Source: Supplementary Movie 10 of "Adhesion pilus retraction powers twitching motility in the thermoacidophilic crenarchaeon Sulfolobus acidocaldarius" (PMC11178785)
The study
The authors film living heat- and acid-loving archaea on glass at high temperature, track cells, and fluorescently label their surfaces. They ask whether the cells move on surfaces and what part, if any, their type IV pili (thin protein filaments projecting from the cell) play. Most of the work uses Sulfolobus acidocaldarius.

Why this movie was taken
It extends the labelled-cell imaging to a second species, wild-type Saccharolobus solfataricus P2, in a field with several neighbouring cells. Surface proteins are labelled non-specifically with Alexa Fluor 568 NHS-ester, which reacts with exposed lysines, so both the cell envelope and protein filaments can be labelled; it is not a pilus-specific marker. Single panel, instant structured illumination microscopy (iSIM), glass-adhered cells. The display appears contrast-inverted: dark means more fluorescence, on a grey background. One frame every 0.5 s; printed clock from 0.0 to 22.0 s. Scale bar 2 µm.

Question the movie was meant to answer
What do the labelled cells and any visible filaments do over time, relative to each other and to the glass?

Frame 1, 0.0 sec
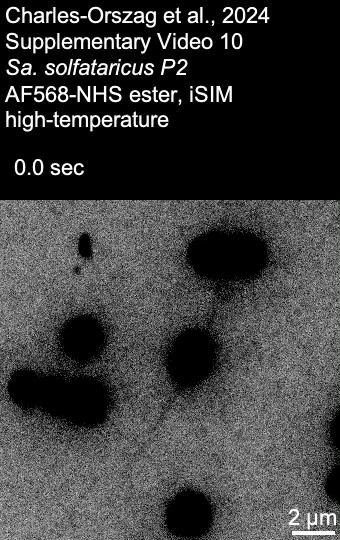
Saccharolobus solfataricus is a heat- and acid-loving archaeon whose membrane is enclosed by a protein S-layer. In Sulfolobales, type IV pilus-family filaments are built from small subunits by a membrane-embedded, ATP-driven machine. Pili serve in adhesion and cell-cell contact, and the related archaellum rotates to drive swimming. The dye reacts with lysines on any exposed protein, so it reports envelope and filaments together and cannot name the filament type. The experiment asks whether filaments extend, retract, bend or pull, and whether cells shift on the glass as they do.

At time zero, the cells sit singly and in contact. Three rounded cells lie apart, an elongated body is probably a touching or dividing pair, and an irregular cluster probably holds several abutting cells. Their envelopes carry so much label that they saturate, which hides cell boundaries and exaggerates the apparent diameters of about 2 µm.

The central cell appears to have a faint, thin filament running several micrometres from its lower side into open space. A second faint streak lies between this cell and the elongated pair, possibly a filament bridging them. The small labelled bodies away from the cells could be vesicles or fragments. One frame cannot show whether anything is moving or what is anchored.

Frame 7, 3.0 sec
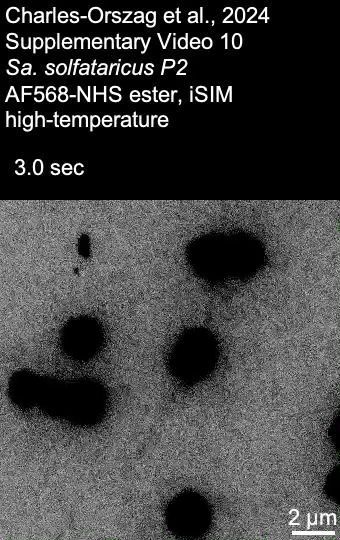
The central cell stays held in place while its free filament keeps to one straight line, which fits a fibre that is taut, stiff or stuck to the glass better than one swinging freely in hot fluid. The filament points the same way within a few degrees from 0.0 to 3.0 s. It weakens at 1.0-1.5 s without disappearing, and at 3.0 s it can be followed again for roughly 3-4 µm beyond the cell. It therefore shows no net retraction, and the flicker probably comes from noise and small movements through the focal plane.

The streak between this cell and the elongated pair also holds its place across the gap and is still present at 3.0 s. A filament held at both ends would fluctuate little, so this supports a bridge without proving attachment.

The central cell only rocks by about 0.1-0.2 µm, and the gap to the pair stays at 1.7-1.9 µm, so neither filament is visibly shortening and there is no clear pulling or crawling. A notch in the elongated body now supports two touching or dividing cells.

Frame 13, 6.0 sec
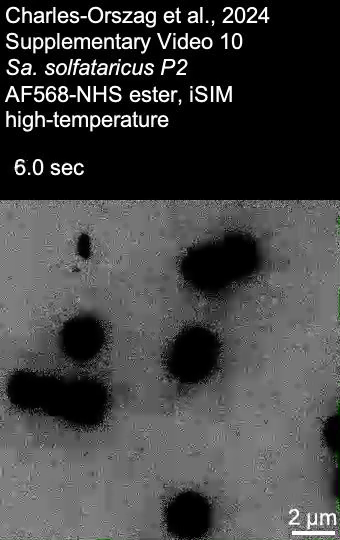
The touching or dividing pair pivots as a unit on the glass, in a quick step rather than a steady crawl. It keeps its orientation through 5.0 s, then tilts about 10-12° by 5.5 s and 17-18° in all by 6.0 s. The two lobes keep their arrangement, and the outer lobe hardly moves, so the pair is probably loosely anchored under that lobe.

The lobe nearer the central cell swings about 0.5 µm toward it, narrowing the gap from about 1.8 to 1.4 µm. A shortening filament bridge could do this, but the central cell does not shift in return, and compression now hides the bridge. Cells at the field margin also shift near 5 s, so fluid motion acting on loosely held cells is a plausible alternative. The other cells hold their places, ruling out drift of the whole field.

The free filament below the central cell remains faintly traceable along its earlier line to about 4.5 s. By 6.0 s only a short trace is left at the cell's lower side, consistent with a filament still rooted there, but its length cannot be judged.

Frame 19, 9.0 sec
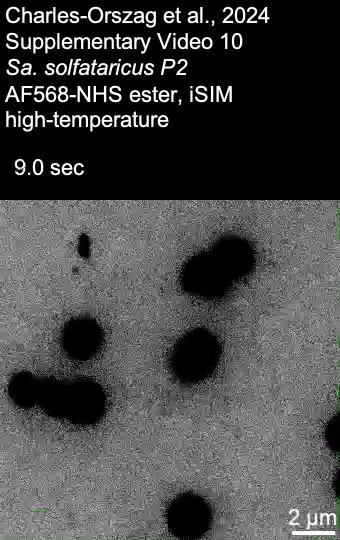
The pair keeps pivoting slightly on the glass, probably still loosely anchored under its outer lobe. It tilts roughly another 10° in the same direction by 9.0 s, more slowly than in the earlier step, as the inner lobe drifts about 0.3 µm further. The gap to the central cell shrinks only slightly, from about 1.4 to 1.3 µm, and that cell only rocks by about 0.1 µm. This gives little support for strong sustained pulling, though a slack or weakly shortening bridge is not excluded. Slack in the anchors, thermal jostling or weak flow could explain the turn.

The pair's waist is now sharper, and the abutting cluster resolves into at least three lobes. Clearer image detail probably accounts for much of this, so it is not evidence of division progressing.

No continuous filament can be traced from the central cell or across the gap. The short trace reported at 6.0 s may have been envelope haze. Filaments may be out of focus or below the noise, so their absence does not show retraction. The single cells and cluster hold their places, so none is visibly crawling.

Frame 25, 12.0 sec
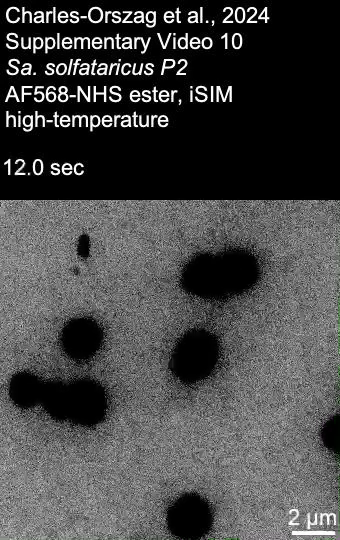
The touching or dividing pair now swings the other way, undoing most of its earlier tilt but not its displacement. The outer lobe moves about 0.6-0.7 µm while the lobe nearer the central cell stays nearly in place, so the pivot has switched: the outer lobe was the fixed one through 9.0 s, and the main anchor now seems to lie under the inner lobe. By this alternation the pair has stepped sideways, and its midpoint lies roughly 0.9 µm from where it began. Loosely tethered cells whose anchors give in turn would move like this; a steadily shortening bridge alone would not. The pair loses roughly 20-25° of tilt, mostly between 9.5 and 11 s, then slows.

The gap to the central cell hardly changes, and that cell only rocks, so nothing visibly pulls the two together in this interval. A faint streak beyond the outer lobe at 9.5 and again at 11.5 s could be a flexible filament, but it is close to the noise and cannot be linked to the swing.

Cells at the field margin also shift or leave view around 11 s. Weak flow or thermal jostling of poorly held cells is therefore a likely cause, while the other cells and the cluster stay put.

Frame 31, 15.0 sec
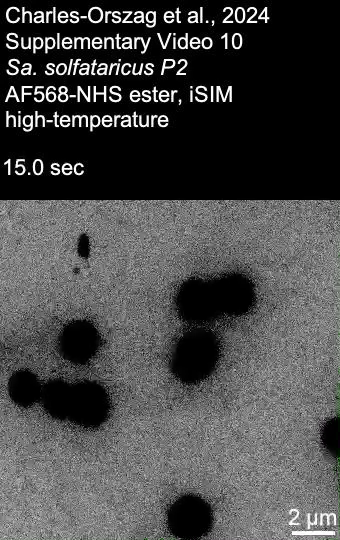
Both lobes of the touching or dividing pair now move together toward the central cell, unlike the alternating steps before. The pair first slides sideways by about 0.4 µm, then closes in between 13.0 and 14.0 s at roughly 0.9 µm/s. It travels about 1.1 µm overall and nearly stops with the gap cut from about 1.4 to 0.3 µm or less. The pair rocks as it goes, so the inner lobe's anchor at 12.0 s has slipped or released.

This brief, directed approach fits a shortening filament reeling in a loosely held pair better than the earlier swings did. The central cell barely shifts, but firm attachment to the glass would let it resist the pull. In *S. acidocaldarius*, adhesion pili have been shown to take part in twitching, although archaeal pilus gene clusters lack a dedicated retraction ATPase (PMC11178815). Here, only faint haze appears in the gap, with no traceable filament, so retraction remains a guess.

The other cells shift by at most about 0.2 µm, which argues against stage drift, but local flow or thermal motion after an anchor slipped could still carry the pair.

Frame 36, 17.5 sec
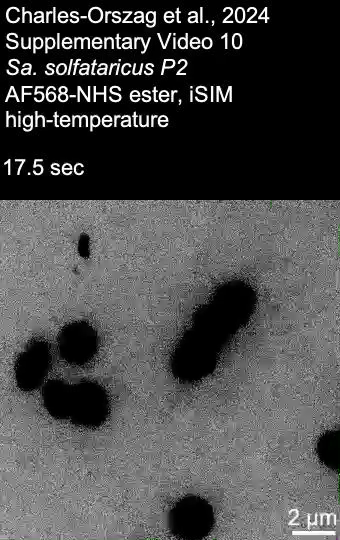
The touching or dividing pair now swings onto the central cell, and the three bodies line up as a chain. Most of the turn, roughly 35-40°, comes by 15.5-16.0 s; the inner lobe travels about 1 µm while the outer lobe stays nearly in place. The outer lobe then draws in by another 0.3 µm around 17.0 s and the chain holds, so contact probably stabilizes it through envelope adhesion or short filaments. Saturation hides whether the surfaces truly touch.

A second event follows: the cluster's end cell creeps about 0.3 µm until 17.0 s, then jumps nearly 1 µm by 17.5 s, leaving its neighbours for the nearby single cell. It was therefore a separate, weakly held cell. Its longer outline could be reorientation or motion blur.

These two cells move in roughly opposite directions, which weakens uniform flow as the explanation. However, a cell at the field margin slips about 0.6 µm between 15.0 and 16.5 s, in much the same direction and at the same time as the pair's swing, so local flow remains possible there. Filament release or retraction could cause the later jump, but a freed cell in hot fluid could diffuse this far. Faint streaks near the single cell and below the central cell are too close to noise to identify a pulling filament.

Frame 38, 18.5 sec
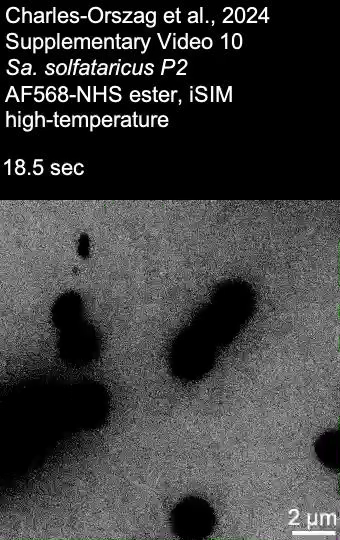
The loose cell finishes its transfer and docks on the far side of the nearby single cell. It covers roughly 2.5 µm by 18.0 s, then only about 0.5 µm as it settles around its neighbour by 18.5 s. Its rounder outline now supports motion or reorientation, not true elongation, at 17.5 s. At roughly 5 µm/s, the jump exceeds the roughly 1 µm/s reported for bacterial type IV pilus retraction, so steady reeling is a poor fit. Release of a stretched tether, diffusion in hot fluid or local flow remain possible. The single cell barely moves, and no connecting filament is visible.

A much larger labelled body with diffuse edges then appears over the remaining cluster cells, probably a floating cell clump out of focus. The loose cell had left its place by 17.5 s and nearly finished its move by 18.0 s, before any part of the clump was in view. The clump did not strike it loose, although the same flow could have acted on both. The central chain stays almost still, so any such flow was local or too weak to shift it.

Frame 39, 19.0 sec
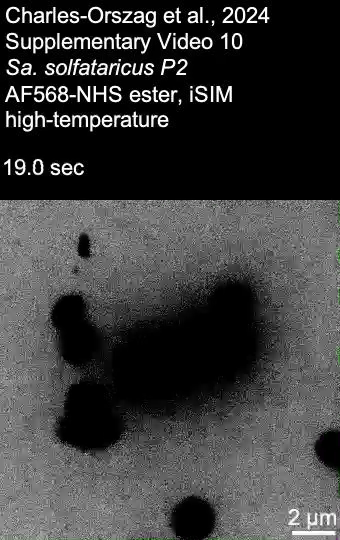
The large, diffuse clump sweeps past above the attached cells, leaving the cluster and now overlying the central chain. If it is the same body in both frames, it covers roughly 7 µm in 0.5 s, or about 14 µm/s. That is far too fast for pilus-driven twitching, and its blurred outline fits a mass suspended above the glass. Convection or local flow probably carries it. Archaellum-driven swimming can reach such speeds in related *Sulfolobus*, but the outline of this body looks more like an aggregate than a single swimmer.

The cluster reappears rearranged, so its contacts did not survive unchanged. One cell seems to hold its old place, but the smaller neighbour's position is empty, and a broad two-lobed body now abuts the remaining cell, reaching about 1 µm beyond the former outline. This could be the neighbour pushed around it, or cells left by the clump. The newly docked cell stays against its neighbour, and both shift by only about 0.1-0.2 µm, which suggests that their contact and glass adhesion resist this disturbance. The chain's far end keeps its position, but the rest is hidden, so whether the clump touches or dislodges it is unknown. No filament can be traced between them.

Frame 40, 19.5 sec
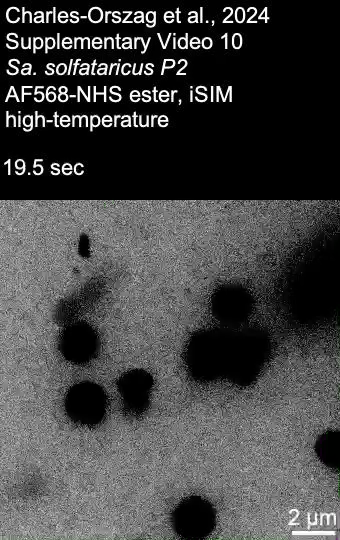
The newly docked pair breaks up and the cluster comes further apart as the clump sweeps on, while better-anchored cells hold. The clump reaches the field edge, a further 7 µm or so along nearly the same line, so steady flow carrying a suspended mass remains the best explanation.

In the docked pair, the outer cell, probably the newcomer, gives way to a faint streak pointing roughly along the clump's path, as if it were lifting off and blurred by fast motion; its neighbour stays put. My 19.0 s suggestion that this contact resisted the disturbance was therefore premature.

The cluster's round cell keeps its place, now alone, and a separate two-lobed body lies nearly 3 µm from where such a body abutted it at 19.0 s. These are probably former members or cells shed by the clump, though identities are uncertain. The chain's end cell remains in place, but the bodies beside it now form a broad, multilobed mass, either rearranged chain cells or cells left by the clump. Together with the end cell, this mass covers about a third more area than the chain did, so some added or blurred material is likely.

Isolated cells barely move, so the stage did not shift. Local shear breaking weak attachments probably explains these changes; no pulling filament is visible.

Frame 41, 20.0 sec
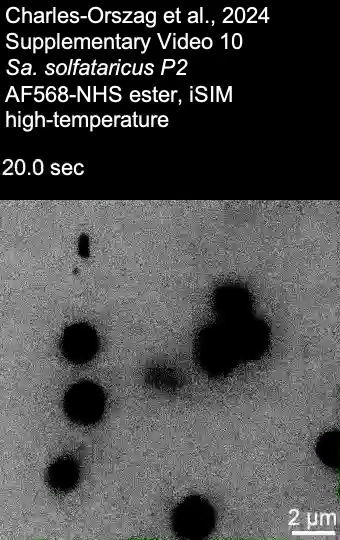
The disturbance is fading: the clump has left the field and the surviving cell contacts are closing up again. The bodies beside the chain's end cell rotate roughly 25-30° and draw in against it, turning the broad mass into a compact three-lobed group. Three lobes match the chain's original three bodies, and the group's area is again within about 5% of the chain's, which favours rearranged chain cells over cells left by the clump. Envelope adhesion or short filaments probably kept them linked while flow reoriented them; saturation hides the contacts.

The streak beside the single cell is gone, so the docked newcomer was probably swept off. The two-lobed body also vanishes, and a faint smudge lies about 1.4 µm away along the clump's path, perhaps the same cells lifting out of focus, or extra material leaving the broad mass. Another, slightly blurred cell appears below the cluster's remaining round cell, possibly the nearby out-of-focus smudge settling toward the glass.

The isolated cells and that round cell stay put, so attachment strength varies between cells. No filament is visible.

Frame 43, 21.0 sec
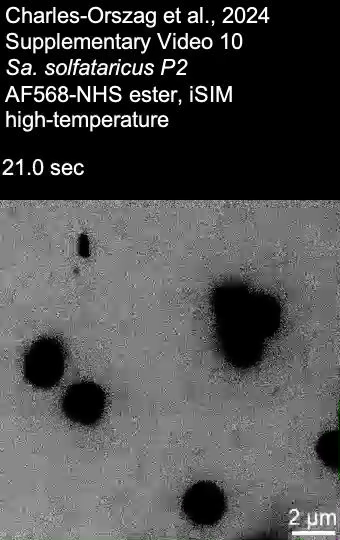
Weak attachments keep failing, so my 20.0 s reading that the disturbance was fading was premature. The single cell that hosted the newcomer barely shifts until 20.5 s, then jumps about 2 µm by 21.0 s. If it is the same cell, it swings roughly 40° around the cluster's fixed round cell at nearly constant spacing, which could mean a tether joins them, though no filament is visible. Its larger, longer outline could be blur or reorientation.

The isolated cell at the lower edge slips about 0.8 µm, mostly after 20.5 s and in a different direction. Local flow or thermal motion after release therefore fits better than uniform flow, perhaps stirred by a diffuse body entering nearby.

The three-lobed group turns another 30° or so around its end cell, mostly by 20.5 s, then holds; that cell is probably the anchor. The slightly blurred cell has gone by 20.5 s, so it had not settled firmly. The smudge becomes a broad streak, then vanishes, more like a drifting body than a filament.

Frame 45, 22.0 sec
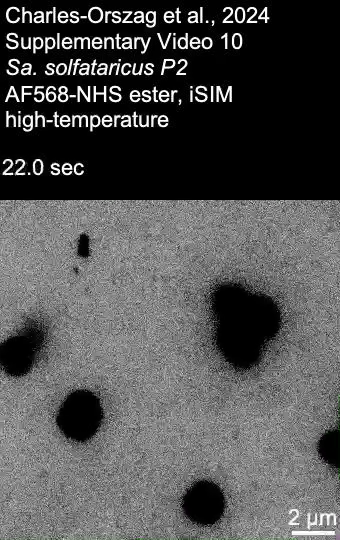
Attachments keep failing as the movie ends, now including the cluster's round cell that had held through the clump's passage. It stays put until 21.5 s, then slips about 0.6 µm by 22.0 s. The mobile cell moves about 0.7 µm in each half-second, turning as it goes, and the spacing between them grows from about 2.6 to 4.1 µm. This weakens the fixed-length tether I suggested at 21.0 s. A snapped or stretching tether remains possible, but separate drifting after release is simpler.

The mobile body becomes longer, then shows a sharp lobe with a diffuse one beside it. It is probably two linked cells, one tilted off the glass, though a passing out-of-focus cell could also produce this.

The three-lobed group and lower isolated cell hold steady, so the field did not shift. Across the movie, cells bind the glass and each other with very unequal strength. Filaments are glimpsed only early and faintly, so their role in these movements remains unproven.

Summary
*Saccharolobus solfataricus* cells hold the glass and each other through envelope proteins and possibly filaments, and this movie shows how unequal those holds are. At 0.0-3.0 s, a faint filament below the central cell and a possible bridge to the neighbouring pair keep to fixed lines without visibly shortening. The pair then steps sideways: its inner lobe swings (5.0-9.0 s), then its outer lobe (9.5-11.0 s). Next, both lobes move about 1 µm toward the central cell (12.5-14.0 s) and join it in a three-body chain by about 16 s. A cluster cell jumps to a nearby single cell at 17.0-18.5 s. From 18.5 to 19.5 s a large, out-of-focus clump sweeps past at about 14 µm/s, probably carried by flow. The cluster breaks up, the newcomer is probably lost, and the chain folds into a compact three-lobed group by 20.0 s. More cells slip from 20.5 to 22.0 s. Most motion is abrupt, fitting attachments that hold, then fail.

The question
Partly answered. Cell behaviour is clear: most cells stay nearly still, then some pivot, jump, join or detach, while the small labelled body stays fixed, ruling out stage drift (compare 0.0, 9.0, 17.5, 19.5 and 22.0 s). Filament behaviour is barely resolved. Plausible filaments are clearest at 0.0-3.0 s and faint to about 4.5 s; their constant direction suggests taut, stiff or glass-bound fibres, without measurable extension or retraction. The approach at 13.0-14.0 s, about 0.9 µm/s, could be pilus pulling, but no filament is traceable then. Flow or thermal motion could explain it, and flow better explains the clump's passage. The label cannot identify pili, so the movie neither shows nor excludes twitching.

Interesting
1. Three cells apparently stay together while their glass attachments change. The central cell, nearly still until 18.5 s, seems to be displaced, while the pair's outer lobe becomes the pivot. The folded group covers nearly the same area as the chain did. Cell-cell bonds may outlast glass bonds. Moderately sure, because the clump briefly hid them. Test: controlled flow on wild type and mutants lacking Ups aggregation pili or adhesion pili.

2. The pair moves one lobe at a time, each serving as pivot for the other, before travelling and docking. Loose tethers that give in turn may let cells explore until they meet a neighbour. The motion is clear, its cause uncertain. Test: track pairs faster in still fluid, comparing energy-depleted cells and pilus mutants; thermal motion should persist, motor-driven approaches should not.

3. Cells keep slipping for over 2 s after the clump passes, including one that had held through it. Shear may weaken bonds that fail later, or flow may continue. In the study's other film of this strain, blurred bodies also pass close to two attached cells, which shift by less than 0.1 µm, so a passing body need not dislodge cells. Low confidence. Test: brief flow pulses, with tracer beads reporting when flow stops.

